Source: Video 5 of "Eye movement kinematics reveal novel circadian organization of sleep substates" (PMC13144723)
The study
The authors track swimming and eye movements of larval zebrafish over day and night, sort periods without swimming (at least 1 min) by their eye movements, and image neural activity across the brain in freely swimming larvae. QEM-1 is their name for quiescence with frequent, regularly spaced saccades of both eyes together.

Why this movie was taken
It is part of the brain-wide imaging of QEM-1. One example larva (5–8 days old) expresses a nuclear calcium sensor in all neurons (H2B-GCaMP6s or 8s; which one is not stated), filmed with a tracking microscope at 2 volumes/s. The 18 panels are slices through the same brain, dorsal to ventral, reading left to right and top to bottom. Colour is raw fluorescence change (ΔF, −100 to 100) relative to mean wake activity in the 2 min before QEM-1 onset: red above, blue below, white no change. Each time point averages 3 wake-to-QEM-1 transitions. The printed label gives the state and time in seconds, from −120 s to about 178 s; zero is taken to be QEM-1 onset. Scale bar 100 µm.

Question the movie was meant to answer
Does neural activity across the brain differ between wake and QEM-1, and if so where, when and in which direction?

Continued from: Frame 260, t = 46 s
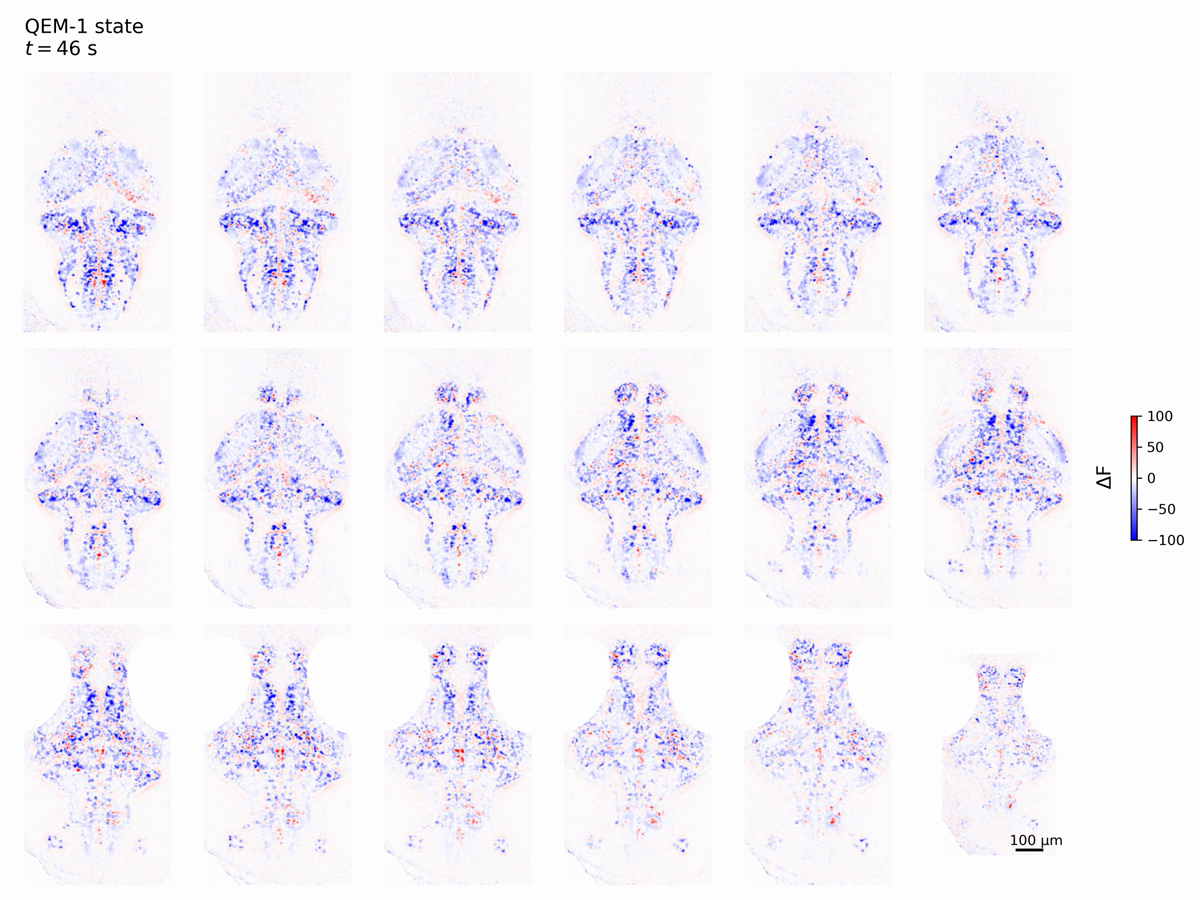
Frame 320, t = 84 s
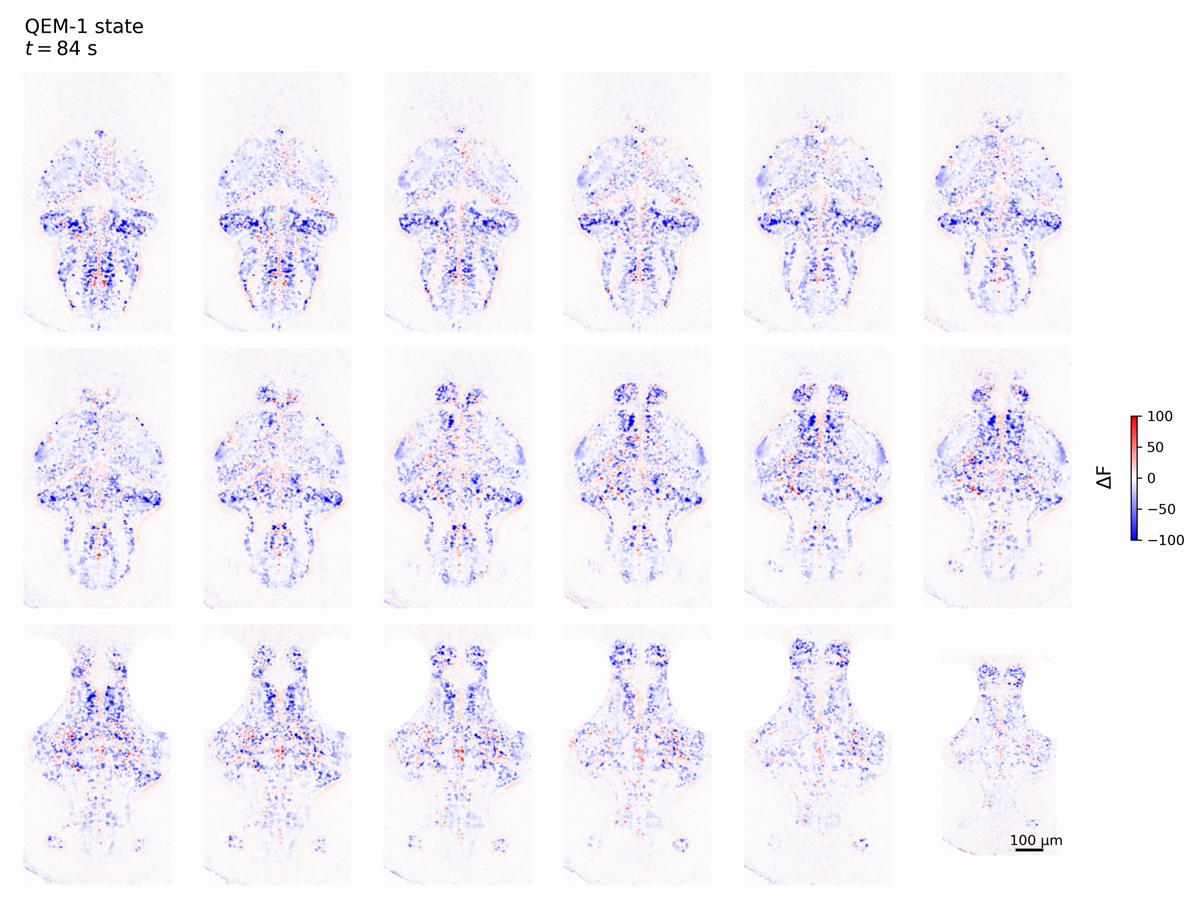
The larva's motor-related quiet deepens slowly until about 80 s, while its tectum fires several times and then goes nearly quiet. In the lobe active at 46 s, the dorsal caudolateral group shifts medially by 52 s. By 58 s rostral and medial cells switch on beside a diffuse rostrolateral patch, with a few medial cells in the other lobe; the rostral cells peak again near 64 s. A separate, more caudal medial group follows at 70–74 s, with a deep rostral patch in the other lobe near 72 s, and all fade by 84 s. The cerebellum and most hindbrain columns stay low, so no swim-like burst accompanies these events; spontaneous assemblies or saccade-shifted views remain possible.

In the first lobe, deep caudal cells rise again by 64 s and persist. Deep midline brainstem also stays raised, while the frontmost forebrain clusters become more uniformly low.

The ventral caudal hindbrain cluster of one side peaks near 58, 70 and 78 s; its partner is weakly raised near 62–66 s and again at 84 s, when the first is low. Cells beside the dorsal hindbrain midline tend to rise on the same side as the active cluster. That coordinated seesaw, unlike the cerebellum where both sides move together, would fit neurons that hold gaze to their own side, but without eye traces it remains a guess.

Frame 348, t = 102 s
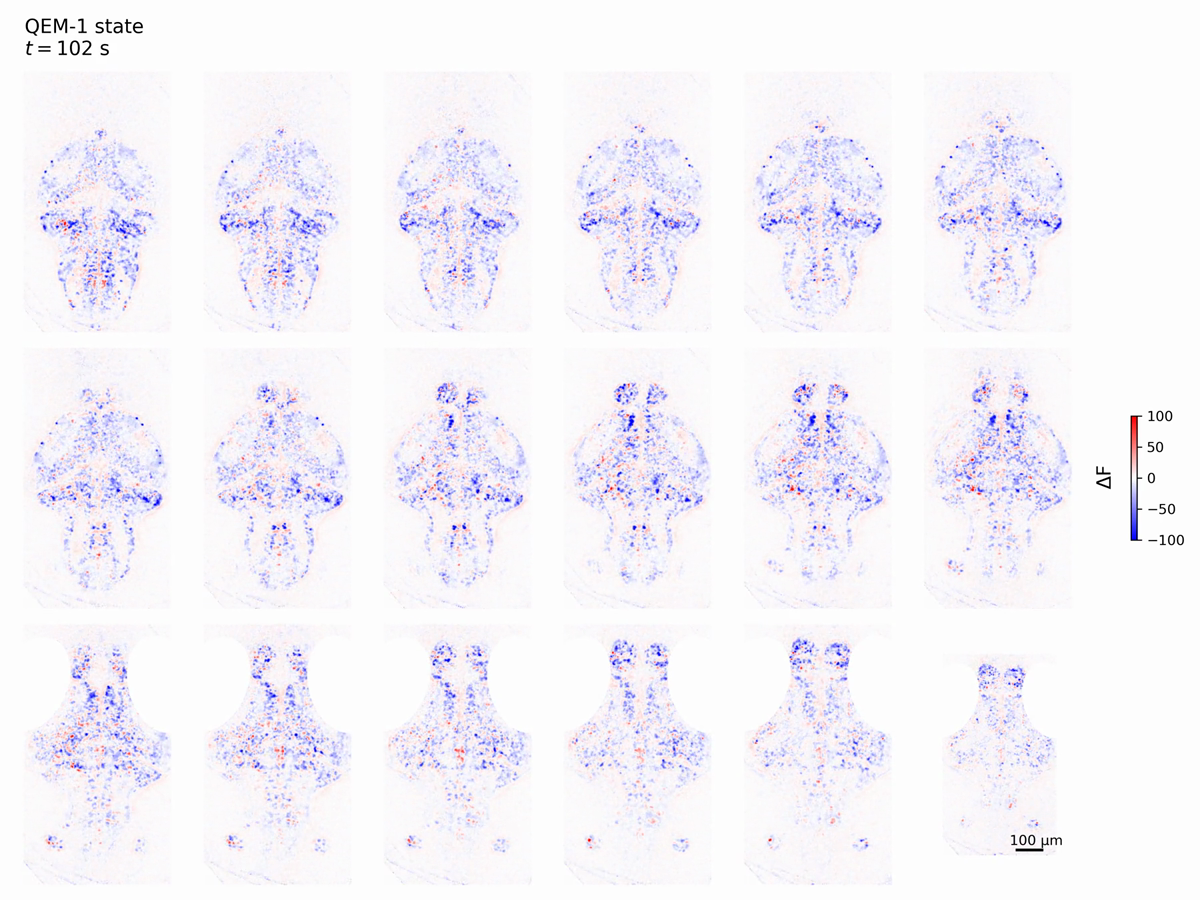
The larva's tectum fires again in a pattern much like the one at 12 s, so its quiet at 84 s was only a pause. In the first lobe, a diffuse rostral patch appears by 86 s and grows by 90 s into a strong band with rostral medial cells. A weaker counterpart forms in the other lobe, and the rise continues ventrally, probably into pretectal or thalamic areas. Caudal dorsal cells join by 92 s, and nearly all of it is gone by 96 s. A recurring spontaneous assembly would fit, as would a saccade returning the eyes to a similar view.

The ventral caudal hindbrain activity crosses from the side raised at 84 s to the other at 88–90 s, consistent with continued alternation.

No swim-like burst accompanies this, and the cerebellum stays mostly low. From 98 to 100 s, however, the dorsal hindbrain loses nearly half of its deficit and the cerebellum and paired forebrain groups about a quarter, while deep midline brainstem dips slightly, the reverse of the change at onset. A small one-sided dorsal cerebellar group is raised, and some frontmost forebrain cells recover. The recovery is already fading in the hindbrain at 102 s; a small movement or a brief arousal in one of the three trials would fit.

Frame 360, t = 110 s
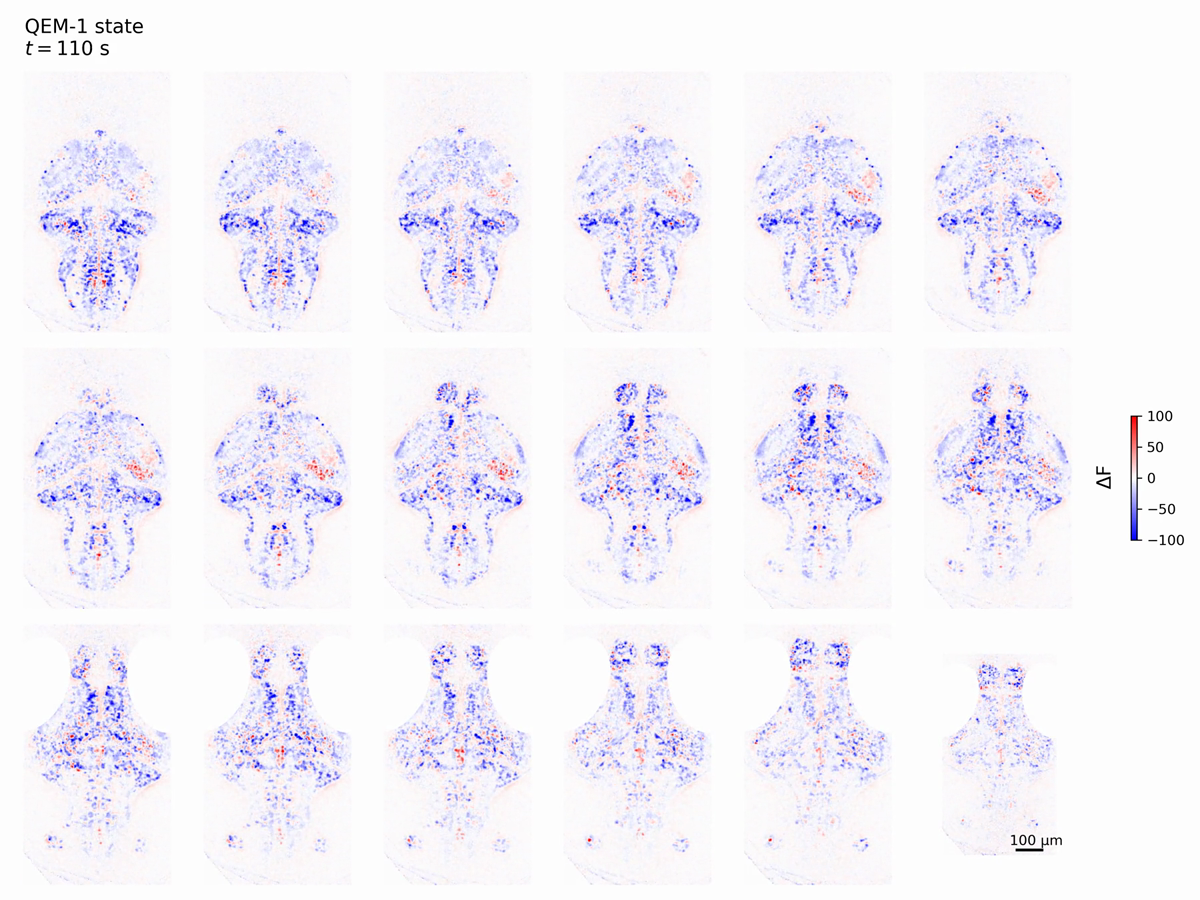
The larva's motor-related quiet deepens again, so the dorsal hindbrain recovery near 100 s was temporary. The dorsal columns sink further below the waking average by about 106 s, the small raised cerebellar group largely disappears, and the frontmost forebrain clusters lose some of their recovery.

Against this low background, the tectum starts another local event. In the lobe active at 46 s, caudolateral cells and an adjoining diffuse lateral patch switch on abruptly between 106 and 108 s, and the cells intensify through many depths by 110 s. Their position resembles the 46 s group, so a recurring spontaneous assembly or a saccade-shifted view toward the rear visual field would fit. The other lobe lacks a counterpart, and no swim-like burst precedes the rise.

Deep midline brainstem, some dorsal hindbrain midline cells and the first lobe's deep caudal cells stay raised, so their sustained activity does not follow this tectal switching.

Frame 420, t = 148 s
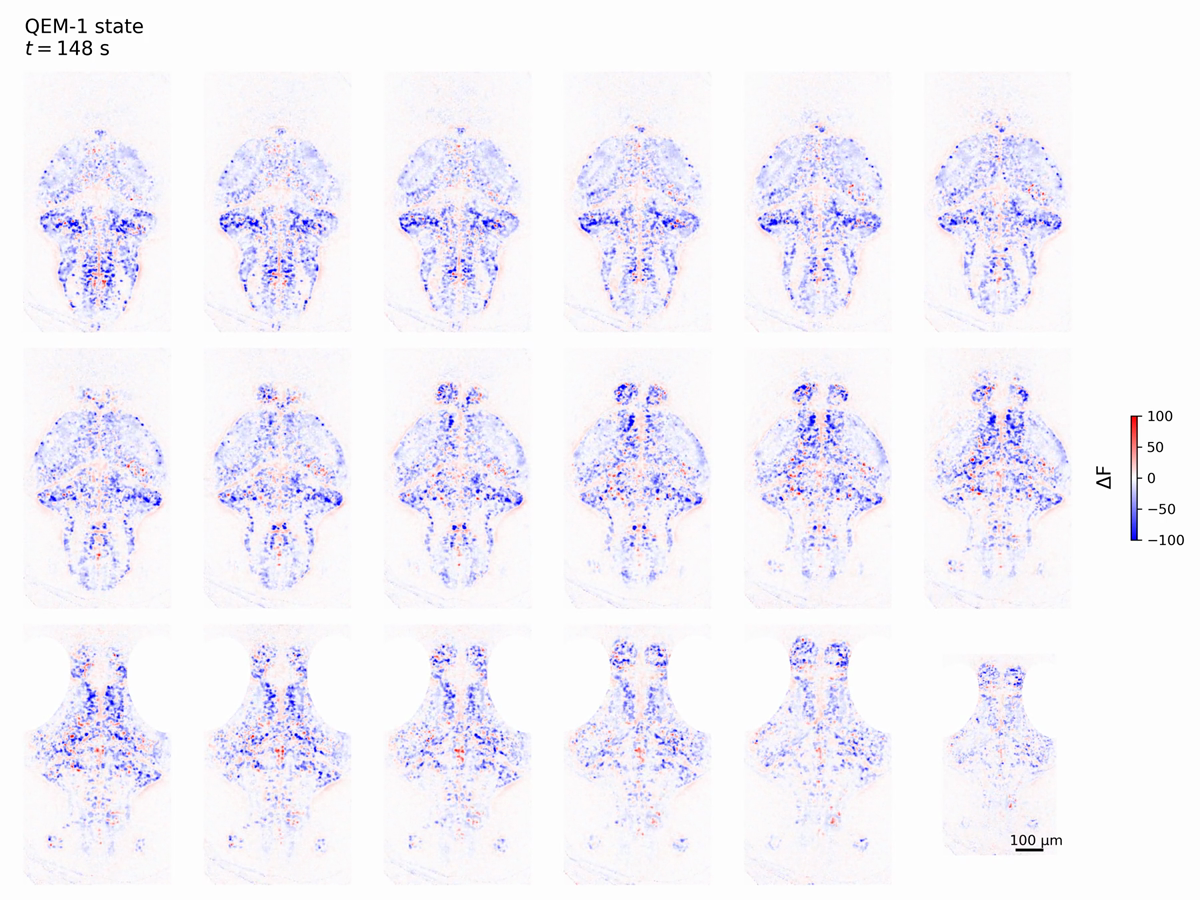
The larva's brain settles further into QEM-1, with one tectal assembly fading slowly while motor-related regions stay quiet. The caudolateral tectal cells that switched on near 108 s remain strong to about 124 s, thin out, brighten slightly again at 136–142 s and are down to a few weakly raised cells by 148 s. Earlier assemblies usually vanished within several seconds, so slow nuclear calcium decay alone is an unlikely cause; repeated firing, or trials firing at different times, would fit better. The adjoining diffuse patch fades sooner. Other tectal events are small and brief: a dorsal caudal group in the other lobe near 118 s, rostromedial cells beside the midline from about 116 to 126 s, a faint rostrolateral patch near 122 s, and a dorsal medial group near 140 s.

The cerebellum, hindbrain columns and paired forebrain groups stay below average, without a swim-like burst. Ventral frontmost cells recover partly near 122 s, then fall again.

Deep midline brainstem stays raised throughout. The ventral caudal hindbrain keeps changing sides: the side less often active is weakly raised from about 126 to 138 s, and the other takes over at 146–148 s. Gaze-related firing remains a guess.

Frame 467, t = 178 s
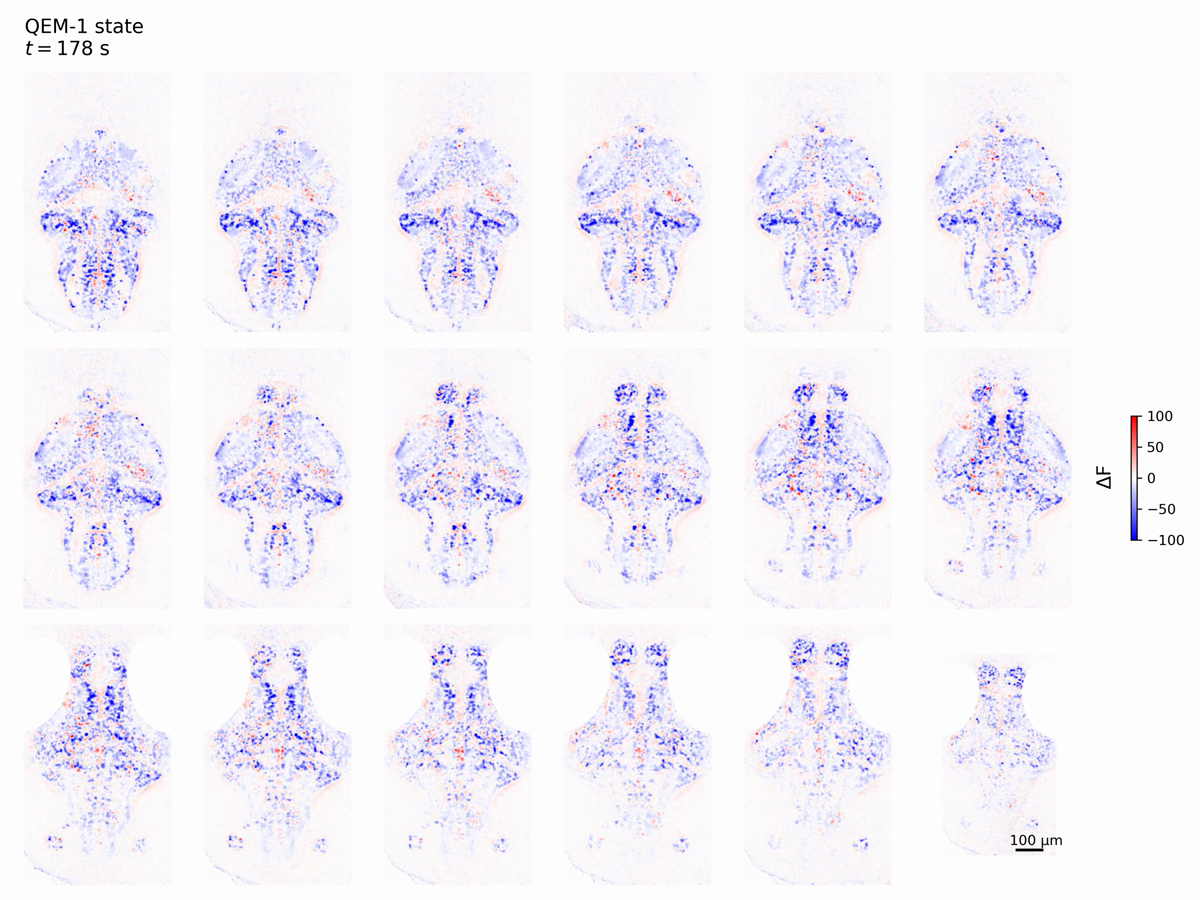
The larva stays in QEM-1 to the end, with the cerebellum, most hindbrain columns and paired forebrain groups below average while small tectal assemblies keep firing. In the lobe active at 46 s, the caudolateral cells and their diffuse patch brighten again by about 158 s and recur to 178 s, matching the 108 s site. From about 172 s the opposite lobe's rostral patch returns weakly with rostromedial cells, peaking at 176 s, echoing 12 and 90 s. Reuse of the same sites fits recurring spontaneous assemblies or saccades returning the eyes to similar views.

The ventral caudal hindbrain continues its seesaw: the side raised at 148 s fades, its partner rises near 158–160 and 168–172 s, and the first side returns at 162–164 and 174–178 s. Deep midline brainstem stays raised.

Overall, motor-related regions fall below average from about 16 s before onset, deepen until about 80 s and stay low, whereas tectal and deep brainstem activity persists locally. Bleaching is unlikely to explain much of this: the brain's mean signal shows no steady decline over the two minutes before the fall, drops abruptly by region, and levels off after about 80 s. Three transitions in one larva, without eye traces, cannot tie these signals to saccades.

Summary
In a larval zebrafish, hindbrain circuits drive swimming, the cerebellum receives sensory and motor signals, and the tectum processes vision; a nuclear calcium sensor reports their firing with a lag of seconds. While awake, the larva showed swim-like bursts in the dorsal hindbrain near −116, −46 and −24 s, often with cerebellar activity and with a bias that changed sides over tens of seconds, as turns or gaze shifts might. The tectum formed changing local patterns, some of them after bursts. From about −16 s the hindbrain fell below its waking average on both sides. Most of the cerebellum and the paired forebrain groups behind the frontmost clusters followed by −6 s. These regions sank further until about 80 s and stayed low to 178 s, apart from brief partial recoveries near 12–14 and 100 s. The larva's brain was not silent: tectal assemblies fired locally near 12, 28, 58–74, 90 and 108–124 s, deep midline brainstem rose through the onset and stayed high, and the two sides of the ventral caudal hindbrain alternated. Loss of swim-related drive probably explains much of the fall.

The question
Yes, activity differs between the states in this larva, but the movie answers only partly. The direction is mainly down: hindbrain columns, cerebellum and paired forebrain groups fall on both sides from −16 to −6 s, are clearly low at −2 s, and remain low at 46 and 178 s. Frames at −120 and −40 s show the mixed waking pattern. Increases are fewer: sustained in deep midline brainstem and a few dorsal hindbrain midline cells (46, 178 s), brief and local in the tectum. Three averaged transitions in one larva give no test of consistency. The waking average includes swimming, so QEM-1 cannot be separated from simply not swimming. Bleaching is an unlikely main cause, since the mean signal did not drift down before the fall and levelled off after about 80 s.

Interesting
1. The ventral caudal hindbrain seesaws between its two sides in QEM-1 (one side near 46, 58, 70, 78, 90 and 148 s, the other near 40, 64, 84, 136 and 170 s), together with cells beside the dorsal midline on the same side, whereas in wake both sides rise together in bursts. Neurons for holding gaze to their own side lie in this part of the hindbrain (PMC8260785), and in the paper's separate QEM-1 example both eyes flip sides about every 4 s. The alternation is fairly sure, although irregular; its link to gaze is a guess. Align single trials to eye traces and register to a brain atlas.

2. Deep midline brainstem cells mirror the motor regions: lowest during the wake burst at −24 s, crossing average near −8 s, high through QEM-1 and slightly lower during the 100 s recovery. They could include raphe neurons, since dorsal raphe activity is elevated in quiescence and its activation suppresses swimming in other zebrafish work (PMC13384494), and the raphe is needed for normal sleep (PMC7748413). The signal is fairly sure, the identity a guess. Label serotonergic neurons, and silence them before expected transitions.

3. Tectal assemblies recur at the same sites without swim-like bursts (rostral at 12, 90 and 176 s; caudolateral at 108 and 158–178 s) and show no clear tie to the hindbrain seesaw. They could be spontaneous or driven by saccade-shifted views. Recurrence is fairly sure, cause unknown. Repeat in darkness or after eye removal. Small paired clusters beside the caudal hindbrain, possibly sensory ganglia, are another lead: awake, they are raised beside the more active hindbrain side (−112 and −40 s), but both are low at −2, 46 and 178 s. Less self-generated flow or touch could explain this; compare swimming, paralysed and hair-cell-ablated larvae.

